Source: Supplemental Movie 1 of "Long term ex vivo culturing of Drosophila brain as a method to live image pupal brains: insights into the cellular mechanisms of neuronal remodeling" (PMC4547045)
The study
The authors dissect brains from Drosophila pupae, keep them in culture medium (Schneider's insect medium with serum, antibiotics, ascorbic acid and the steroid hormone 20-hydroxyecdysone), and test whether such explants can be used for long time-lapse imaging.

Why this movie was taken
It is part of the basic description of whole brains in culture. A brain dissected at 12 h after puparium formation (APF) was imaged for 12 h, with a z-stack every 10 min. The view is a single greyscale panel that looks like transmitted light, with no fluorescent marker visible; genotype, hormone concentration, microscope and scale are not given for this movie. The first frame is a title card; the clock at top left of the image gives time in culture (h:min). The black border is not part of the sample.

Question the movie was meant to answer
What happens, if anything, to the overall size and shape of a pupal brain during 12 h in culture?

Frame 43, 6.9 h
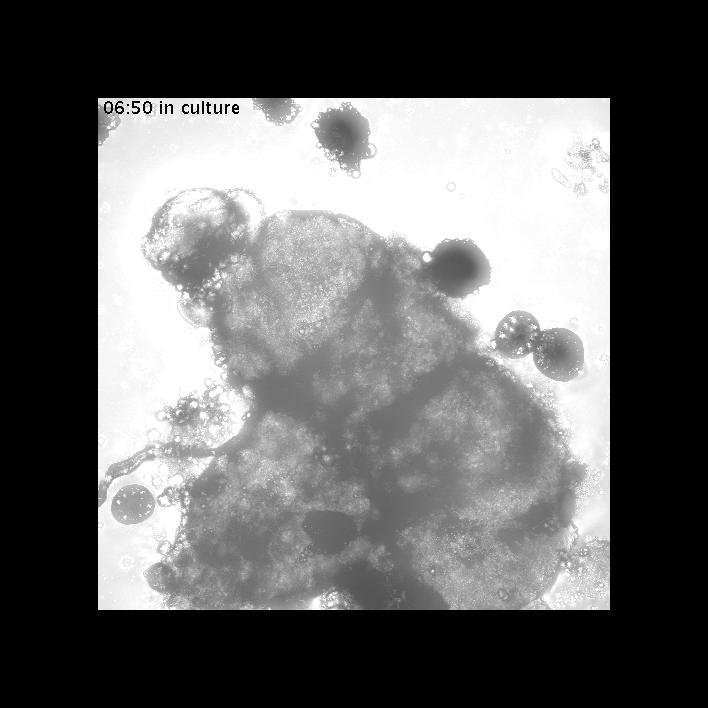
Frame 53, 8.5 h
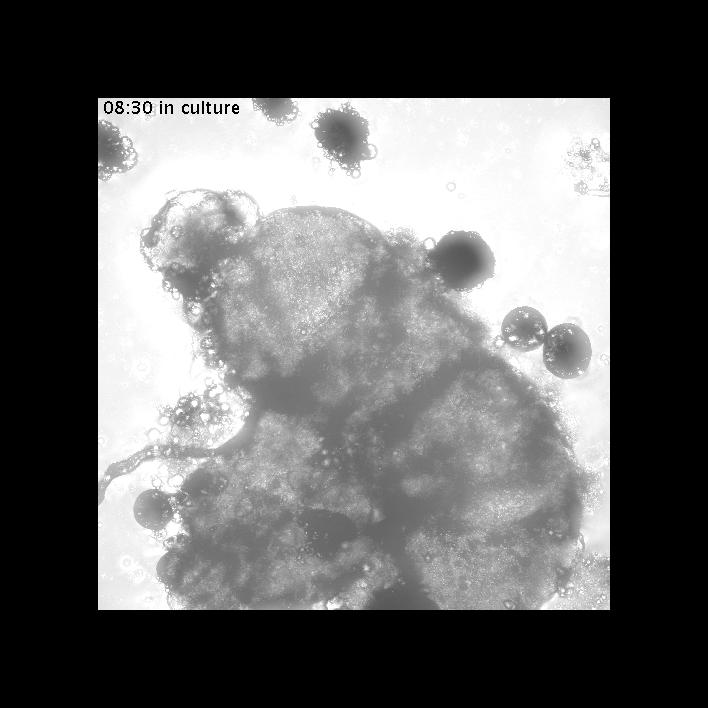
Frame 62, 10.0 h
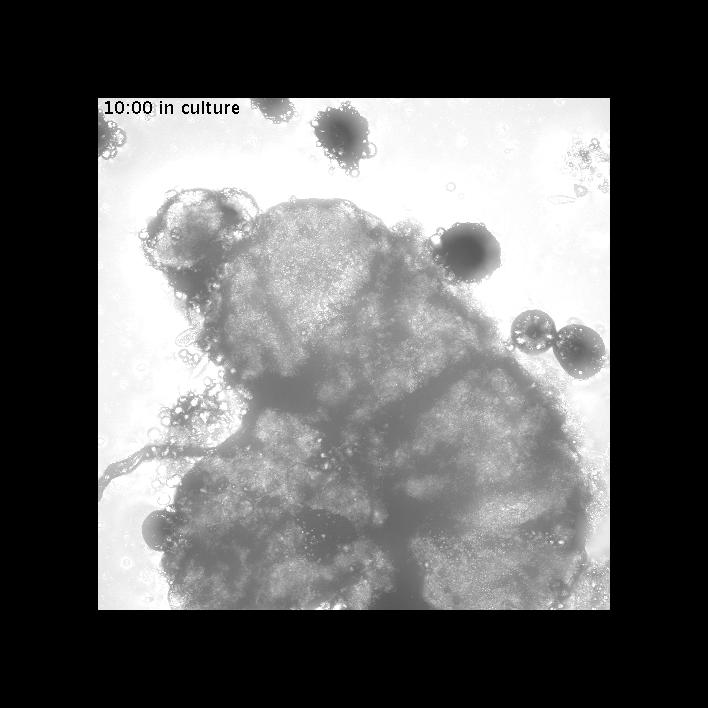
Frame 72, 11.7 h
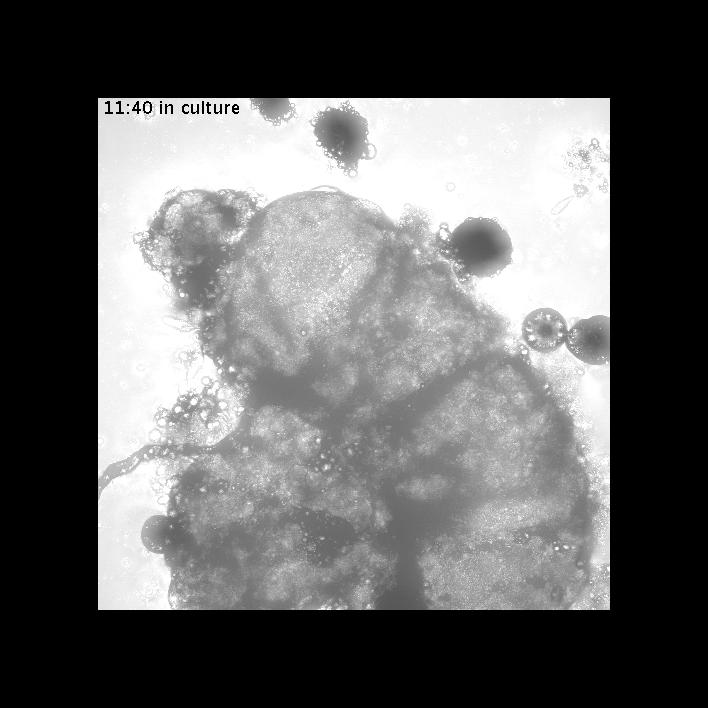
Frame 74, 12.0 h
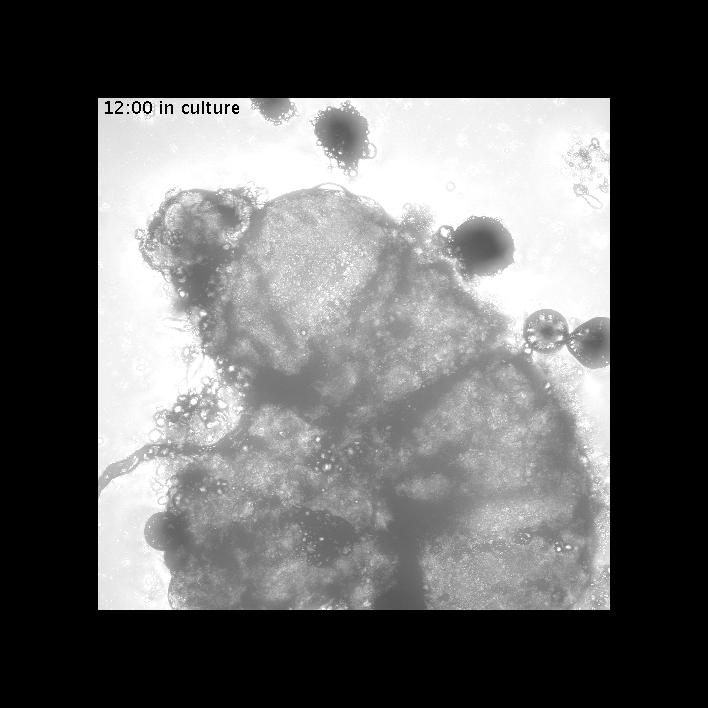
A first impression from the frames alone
Delayed, multi-lobe expansion starts about 7 h into culture, after hours of no net spreading. Frames show that after fast settling the brain held or slightly lost visible area until about 07:00. The dome and both hemisphere flanks, and parts of the nerve cord, then moved outward in different directions and kept going to 12:00, carrying the neighbouring spheres with them. Passive settling should be fastest at the start and then decay, so a late onset needs another cause. Inference: the surface glia and matrix sheath may yield after several hours (stage-appropriate remodelling or damage), osmotic control may fail, or hormone-timed tissue growth may occur. One projected view cannot separate these.

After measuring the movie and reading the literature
Cultured fly brain outline widens late in places
In one cultured fly pupal brain, the tip of one hemisphere and part of the nerve cord edge stayed nearly still for about seven to eight hours and then moved outward, but tissue inside the hemispheres was already spreading hours earlier, so this fits the known growth of cultured brains hidden at first by settling better than a late start.

The test that would settle the cause, volume and height from z-stacks in several brains, cannot be done here: there is one projected movie of one brain, and none of the four other movies opened shows a brain outline.

A brain taken at 12 h after puparium formation should be elongating and forming its optic lobes. The first reader saw it hold still and then expand in several lobes from about 7 h in culture. The late outward movement exists: 33 of 37 rays end further out at 12 h than at 7 h. A pause followed by an onset is narrower. Of 12 cleanly tracked rays, 8 break between 7.0 and 8.5 h: 4 of 5 at the upper hemisphere, 4 of 5 on the upper cord flank, 0 of 2 on the right hemisphere. At the upper hemisphere's tip the edge is flat to 7 h, then moves 4.3-5.9 px/h. The right hemisphere instead retracts early and turns at an ill-defined time, about 5-7 h on most rays. The left cord edge moves outward from the start.

The strongest evidence against a late start lies inside the tissue. By 6 h, projected texture had spread 21% in the upper and 14% in the right hemisphere. It first seemed to speed up at 7.3-7.5 h, but a sudden inward jerk at 06:20-06:30 (frames 40-41), missed by the reader and unexplained, produced much of that. With the jerk fitted, the upper hemisphere's interior speeds up at 4.2 h, and then runs nearly steadily; the right hemisphere does quicken, at about 6.7 h. Zoom, focus change and general swelling are unlikely: free spheres keep their area, and sharpness does not change at onset.

I infer that settling and tilt masked growth already under way. The supplement warns that brains settle, mostly in depth, in the first few hours. The reader's argument, that a late onset excludes settling, fails because settling need only hide the start. Against me stand the sharp break at the upper hemisphere's tip and the late upper cord flank. Texture in a projection may also reflect tilt or flattening. Sheath yielding, osmotic failure and hormone timing are untested.

The source paper already uses this movie beside its hemisphere-length result and reports growth in culture with a slight delay. Its mean curve, N=6, rises steadily without a plateau; its mounting figure adds no size data. What is left as new is the edge timing in one brain, of little weight without replicates.

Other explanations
1) True delayed start, from recovery or developmental age (15%). For: 8 of 12 clean rays break at 7.0-8.5 h. Against: 0 of 2 clean right-hemisphere rays do, left cord moves from the start, dome interior breaks at 4.2 h; no plateau in Fig. 1C.
2) Sheath loosening as the main cause (5%). For: surface glia and matrix set CNS shape at other stages (abstracts); moth 20-hydroxyecdysone/MMP2 work. Against: no marker, nothing in the movie tests it.
3) Flattening, deterioration or osmotic failure (12%). For: edges roughen by eye; lost height cannot be excluded. Against: free spheres do not swell (a different tissue); texture stays sharp.
4) Focus, zoom or stage artefact for the whole effect (3%). For: the jerk just before the onset. Against: dome-tip onset survives a step term, debris does not enlarge, sharpness is steady. The artefact does, however, account for the apparent dome texture speed-up at 7.3 h.

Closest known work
Nearest: PMC4547045 (source, opened): same tissue, age and culture; growth in culture with slight delay. Left as new: only the timing in one brain's outline, which its N=6 mean curve does not show.
PMC7576353 (opened, passages): agarose immobilisation of fly explants; notes explants in wells still move; no brain size time course in the passages read.
PMC12858071 (opened, passages): moth, 20-hydroxyecdysone and MMP2 in brain development; different species, no live outline timing in the passages read.
PMC6562144 (opened, passages): Mmp2 and the CNS matrix in barrier formation; not pupal shape.
PMC12504768 (opened, passages): MMPs in pupal axon remodelling; no brain expansion in what I read.
PMC11373656, PMC10390342, PMC5042436 (search entries only, not opened): CNS shape control by surface glia or matrix; disc culture.

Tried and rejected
My own first conclusion that hemisphere texture roughly doubled its pace at 7.3-7.5 h was dropped: a step term moves the dome break to 4.2 h. Phase correlation on corner debris was unstable. First-bright-pixel edges failed on the bright dome and spheres. Upper sector area was too noisy. Dome-width and band-to-right-hemisphere rays in a check jumped to other features. In a check, 25 of 37 rays hit the search limit at least once and were not used for the clean count. Flow before 1 h is unreliable. Affine spread in the axon movies is weak because labelled axons are lost.

